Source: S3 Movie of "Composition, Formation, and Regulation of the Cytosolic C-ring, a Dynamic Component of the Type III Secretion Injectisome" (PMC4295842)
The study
The authues use functional fluorescent fusions in live Yersinia enterocolitica (strain lacking the main virulence effectors) to study the type III secretion injectisome, in particular its cytosolic C-ring protein YscQ.

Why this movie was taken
It is one of three photobleaching (FRAP) movies, each of a different injectisome component. Here the bacteria express EGFP-YscQ from its native promoter on the virulence plasmid; the single grey channel is EGFP fluorescence, widefield. A single fluorescent spot in one cell is bleached with a 20 ms pulse of a tightly focused laser; which spot is not marked in the frames seen. Cells were probably in secretion-permissive medium (the caption does not say). Displayed frames are walking averages of three 40 ms exposures, except the bleach frame. After the bleach: 25 frames at 1 s, 25 at 2 s, 25 at 4 s and 26 at 6 s intervals (about 5.5 min), so playback time is not uniform. The remaining roughly 11 frames are presumably pre-bleach and bleach. About 50 nm per pixel (field about 6.4 µm); no clock or scale bar seen.

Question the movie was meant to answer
What happens to the fluorescence of the bleached spot, and of the rest of the cell, over the minutes after bleaching?

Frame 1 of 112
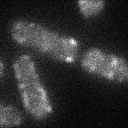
These Yersinia carry type III secretion injectisomes, machines that span both membranes and export effector proteins through a hollow needle into host cells. On the cytosolic side sits the C-ring, or sorting platform, which contains YscQ and, with its partner proteins, is thought from other work to receive export substrates and link them to the ATPase and export gate. Because EGFP-YscQ is made from its native promoter, its signal should approximate the normal balance between assembled and free protein.

Both pools are visible now. YscQ concentrates in spots along the cell periphery, as expected for injectisomes at the membrane: one cell has two strong spots on opposite sides near one pole, and others have weaker spots or a string of them along their flanks. Each spot may be one injectisome or several too close to resolve. YscQ also fills the cell interiors diffusely, probably as free protein or small complexes in the cytosol.

The bleach will ask whether these pools exchange. If docked YscQ is fixed, the bleached spot should stay dark; if subunits swap, it should regain signal from unbleached YscQ in the same cell. This frame is presumably pre-bleach, so it gives the starting distribution but says nothing yet about turnover.

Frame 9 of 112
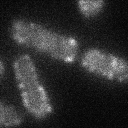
The YscQ distribution is close to steady state: no spot has been lost or gained, and none has been bleached yet. The pair near one cell pole and the string along the neighbour's flanks keep their places. Fluorescence has slipped by about 5%, in the neighbours too, which points to mild loss of EGFP signal under the imaging light rather than loss of YscQ. The time covered is uncertain because the spacing of these presumably pre-bleach frames is not given.

Fixed positions fit YscQ docked beneath injectisomes whose rings, in other work, span both membranes and the peptidoglycan between them, which would hold them in place. The diffuse signal stays spread through each cell without visible clumping, as expected for a mobile cytosolic pool.

Nearly constant spots do not show that the docked molecules are permanent. If YscQ left and joined at equal rates, the spots would look just like this, because incoming and outgoing copies are equally fluorescent. Only bleaching one spot can separate the two cases.

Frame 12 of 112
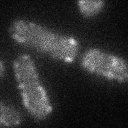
The YscQ pools remain in their resting distribution, with no sign yet that any spot has been bleached. Both strong spots flanking one cell pole are as distinct from the surrounding cytosol as before. The neighbour's flank spots keep their places, varying only within the frame-to-frame flicker, so the loss of one weak spot would be hard to spot but nothing suggests it.

No cell interior has dimmed noticeably either. That is a second useful check: a focused pulse through a bacterium this thin would probably also bleach cytosolic YscQ above and below the spot, and free protein should mix across a few micrometres within about a second, leaving the whole cell slightly darker.

By the frame count the bleach is due about now, but that count is approximate. These frames therefore still serve as baseline and say nothing about exchange.

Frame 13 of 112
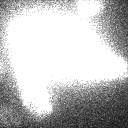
The laser pulse has arrived, marking time zero for YscQ exchange. EGFP in and around the focus is driven so hard that its emission, probably with some scattered laser light, saturates the camera. The glare is no rise in YscQ: it engulfs the cell with the two strong polar spots and spreads into its neighbours, whose outlines it partly follows, so they too are probably being excited by the beam's fringes.

Underneath, the intense light should be destroying EGFP chromophores while probably leaving YscQ itself intact and docked. In 20 ms, docked subunits should barely move, but free YscQ could diffuse several hundred nanometres, so part of the cytosolic pool probably passes through the beam and is bleached as well.

The glare's extent suggests a target in the two-spot cell, but saturation hides which spot was hit and how much signal was lost. The next frames must show that, and whether neighbouring cells dimmed.

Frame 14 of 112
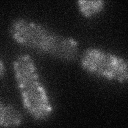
The pulse has bleached YscQ at one of the two polar sites. That spot is gone: its flank is no brighter than the nearby cell edge. The injectisome there is probably still intact, carrying YscQ whose EGFP no longer emits. Its partner, about 0.9 µm away across the pole, still stands out but has lost about half of its excess over the local cytosol. The tail of the beam therefore reached it too, and it is a partly bleached companion rather than a clean control.

The free pool was also hit. The loss is graded, from about half at the bleached pole to about a tenth at the far pole, with no sharp step in the middle, so a sealed septum is not needed to explain it. Free YscQ should even out across this cell within about a second at the diffusion rates measured in other work (PMC5490264). The lasting gradient may instead include YscQ docked at unresolved injectisomes above and below the beam, or EGFP driven into a temporary dark state.

One neighbour dimmed by only a few percent and the adjoining one by about a tenth, so fringe excitation cost them little. Any recovery must now draw on this cell's reduced fluorescent pool.

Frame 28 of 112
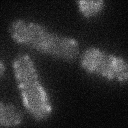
YscQ fluorescence is filling back into the darkened half of the cell, while the bleached site has not yet regained a distinct spot. By about 15 s after the pulse, that half has brightened by roughly a fifth and is closer to the other half, though still dimmer. Exchange of bleached and unbleached copies along the cell could do this, but then the other half should dim, and it does not. The cell as a whole gains several percent relative to its neighbours, so some EGFP has probably recovered from a reversible dark state, a known complication in GFP bleaching experiments (PMC4169462), or focus has changed slightly. The gain is too quick to be explained by newly made, matured EGFP.

On the bleached flank the signal rises only with the surrounding cytosol, and its local excess stays at zero. Refilling of the pool, or recovery from a dark state, should therefore not be mistaken for YscQ docking. Fluorescent YscQ is within reach of the injectisome, so the slow step in any exchange is more likely release of a docked, bleached subunit to free a binding place.

The partner spot holds steady at about half its original strength, and neighbouring cells show no clear loss, so exchange remains undecided.

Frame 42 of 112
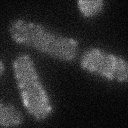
The YscQ signal has nearly evened out along the bleached cell by about half a minute after the pulse. The formerly darker half now almost matches the other, although the last stretch by the bleached pole still lags, and the whole cell stays dimmer than its neighbours. The smooth filling, with no step, fits cytosol that is continuous between the halves. Its time constant, roughly 15 s, is far too slow for free YscQ: even the larger cytosolic complexes found in other work move at about 1-2 µm²/s (PMC10769875), fast enough to cross this cell in seconds. Slow exchange at injectisomes too dim to resolve, dark-state EGFP, or both, probably account for the delay.

At the bleached flank, the cell edge is perhaps slightly brighter than the adjacent cytosol in the last frames. This could be the first fluorescent YscQ docking at the injectisome, but it is within the flicker and no distinct spot has formed.

The partner spot has become less distinct. Exchange does not predict this, because the pulse had already bleached about half of it and the pool around it is gaining signal. A flank spot in an unbleached neighbour fades even more over the same seconds, so a focus change is the simpler explanation. Exchange remains unproven.

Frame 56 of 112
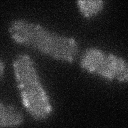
The bleached injectisome is probably taking up fluorescent YscQ again. By about a minute after the pulse, a weak spot stands out from the cytosol at the bleached flank of the pole, at the site of the original spot and with roughly a sixth of its former excess. Earlier this edge rose only with the free pool. That pool had already nearly evened out, so the local excess suggests docking, limited more by release of bleached subunits than by diffusion. A minute is also short for new EGFP-YscQ to be made and mature.

The half-bleached spot opposite is fainter than early in this interval, so the two sites look more alike. Its fading is no larger than that of some spots in the unbleached neighbour, where one flank cluster has sharpened while spots on the other flank remain blurred. This is probably a change of focus or tilt, and says little about exchange. Better focus on one flank could also help reveal the new spot. Recovery is still partial and close to flicker; persistence would settle it.

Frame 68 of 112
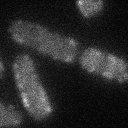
Docked YscQ is being replaced at the bleached injectisome. The spot seen tentatively a minute after the pulse has grown and persisted to about a minute and a half, reaching some 40% of its original excess over the cytosol, and both polar sites now stand out modestly at similar brightness. A site that stays bright through repeated frames is unlikely to be flicker, so fluorescent subunits have probably docked where bleached ones left. The spot returns within about 50 nm of its old place, suggesting that the membrane-bound part of the machine stays put while its cytosolic YscQ turns over. In the matching bleaching movies of the ring protein YscC and the export-gate protein YscV, the bleached spots stay dark.

EGFP recovering from a reversible dark state is a weak alternative, because the cytosol brightened in the first seconds while this spot did not. The partner, half bleached by the pulse, shows no further loss here.

The whole cell remains dimmer than its neighbours, so full recovery is not expected even if every docked subunit swaps. The neighbour's flank clusters keep their places but vary in contrast, so the exchange rate cannot be read precisely by eye.

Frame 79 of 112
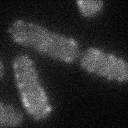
Uptake of fluorescent YscQ at the bleached injectisome shows a pause. From about one and a half to just over two minutes after the pulse, both polar sites remain modestly brighter than the cytosol and similar to each other, with no further gain beyond flicker. This persistence strengthens the case for exchange.

A pause is not yet balance. Once exchange is complete, docked and free YscQ should carry the same bleached fraction, so each spot should regain its original contrast against a cytosol that stays somewhat dim. The cell has kept roughly four fifths of its brightness relative to its neighbours, yet the bleached site has only about a third of its former excess and its partner about two fifths. Exchange may be unfinished, or focus may have shifted. Focus is a real concern, because spots in the adjoining unbleached cell have blurred into its cytosol, while one of the other neighbour's flank clusters remains distinct and in place. The two sites are nearly alike, as they were before the pulse, which fits both drawing on one pool, but a plateau is not proven.

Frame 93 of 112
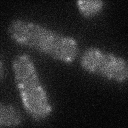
Docked YscQ at the bleached injectisome gains again between a little over two minutes and nearly three and a half minutes after the pulse, reaching about half of its original excess over the cytosol. Its half-bleached partner gains less, so the two now have about the same relative strength as before the pulse. This fits continuing exchange, though part of the gain may be focus: the whole bleached cell brightens while its neighbours dim, as a slight tilt or focal shift would cause.

On shorter times the sites trade prominence: the partner is the more distinct partway through, and by the end the bleached site is the sharper. A shared pool would not drive them in opposite directions within seconds, so these swings are probably focus or noise, perhaps with some fluctuation in the number of docked subunits.

In the unbleached neighbour, one flank cluster now resolves into several separate spots, and a spot opposite has sharpened. A slight focal shift explains this more simply than new injectisomes assembling, and it suggests that the cluster holds several injectisomes.

Because the bleached cell's brightening coincides with the neighbours' dimming, it is no good evidence for new EGFP-YscQ. The cell remains dimmer than they are.

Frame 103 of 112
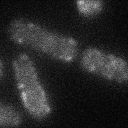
YscQ continues to occupy both polar injectisomes from nearly three and a half to about four and a half minutes after the pulse. The bleached site stands out most strongly at about four minutes, at up to roughly 70% of its original excess over the cytosol, and its partner sharpens at the same moment. Both then weaken. Because the two rise and fall together while the cytosol does not brighten, the pole probably passed through better focus, and the peak should not be read as a burst of docking followed by loss. It does show that the bleached site now carries at least as much fluorescent YscQ as its half-bleached partner, as expected if bleached and fluorescent subunits are near equilibrium between docked and free YscQ.

A weak site near the bleached cell's far pole becomes more compact, and a spot sharpens in the adjoining unbleached cell while spots opposite the other neighbour's flank cluster blur. Slight focal change explains these more simply than injectisome assembly.

The bleached cell remains dimmer than its neighbours, so newly made EGFP-YscQ has still not visibly restored its pool.

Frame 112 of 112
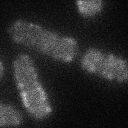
YscQ at the two polar injectisomes ends the movie, about five and a half minutes after the pulse, with both sites present and about equal, each with roughly a third of its original excess over the cytosol. The bleached site first sinks almost into the cytosol while its partner stands out, then returns as the partner softens. Changes in tens of seconds that go opposite ways fit focus and noise better than loss of docked YscQ.

The unbleached neighbour supports that reading. Its main flank cluster stays in place while spots along the opposite flank sharpen into a row, and the weak site near the bleached cell's far pole blurs. Injectisomes are probably passing in and out of focus, not assembling or dissolving.

The bleached cell is still dimmer than its neighbours, so exchange has probably shared out the surviving fluorescent YscQ without visible replenishment by synthesis. Overall, the movie favours YscQ turnover at a stationary injectisome over about a minute, in line with recovery half-times of 56-68 s reported from many spots (PMC12603124, PMC10769875). One noisy spot cannot give a precise rate or show whether every docked subunit swaps.

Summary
The injectisome is a membrane-anchored export machine with YscQ at its cytosolic base. Before bleaching, EGFP-YscQ marked two strong sites flanking one cell pole, weaker flank sites in neighbours and a diffuse cytosolic pool, all nearly steady. The pulse (frame 13, time zero) removed the signal at one polar site, took about half from its partner 0.9 µm away, and dimmed the cell in a gradient, from about half at that pole to about a tenth at the far one. Over about 30 s the cytosol nearly evened out, while the bleached site stayed indistinct. By about 1 min a weak spot had returned there. It matched its half-bleached partner by about 1.5 min, at some 40% of its original excess over the cytosol, paused, and reached about half by 3 min and somewhat more at 4 min. Later swings, partly shared with the partner, are probably focus; both sites end at about a third. The cell stayed dimmer than its neighbours. The likely explanation is that bleached YscQ left a stationary injectisome and fluorescent YscQ from the same cell's pool replaced it, with no clear replenishment by synthesis.

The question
The bleached spot disappears, then partly regains fluorescence at the same place, starting within about a minute. The rest of the cell loses signal at the pulse, evens out over tens of seconds and stays dim. The partner spot loses half its strength at the pulse and shows no steady trend afterwards. The movie answers this in good part. Frame 1 shows the strong pair, frame 14 the losses, frame 42 a nearly even cytosol with no distinct spot at the bleached site, frames 56–68 the return, and frame 98 the strongest recovery. In the matching movies of YscC and YscV the bleached spots stay dark. Exchange is the best explanation, and relative to its partner the site recovers with a half-time of about a minute, close to the 56–68 s reported from many spots (PMC12603124, PMC10769875). Focus changes and noise in a single spot leave the exact rate and completeness open. EGFP recovering from a dark state probably helped the cytosol in the first seconds, but not the spot, which stayed dark then.

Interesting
1. The cell takes tens of seconds to even out, with a time constant of roughly 15 s. Cytosolic YscQ, even in large complexes, diffuses at about 1–2 µm²/s in other work (PMC10769875), so it should mix in seconds. A smooth gradient without a step argues against a septum. Exchange at unresolved injectisomes or dark-state EGFP may explain the delay. I am fairly sure of the delay, less of its cause. The same bleach in cells lacking the membrane rings, and in cells with free EGFP, would test this.

2. The bleached spot catches up with its half-bleached partner and then stays roughly level with it, as expected if both share one YscQ pool. Yet exchange should also have raised the partner, because the pool kept about three quarters of its fluorescence, and no lasting rise is seen. Focus or imaging bleaching may hide it, or the sites may hold less YscQ than before. Confidence is low to moderate. Focus-stabilised imaging with a stable injectisome marker in a second colour, and mock-bleached controls, would test it.

3. One neighbour has flank clusters that hold position for minutes, whereas the bleached cell has mainly a polar pair. Clusters have been seen in other work and taken to mean that new injectisomes insert near existing ones (PMC10769875). I am fairly sure of the clusters; this movie does not show how they arose. Following newly induced assembly by super-resolution imaging with a membrane-ring marker would test it.

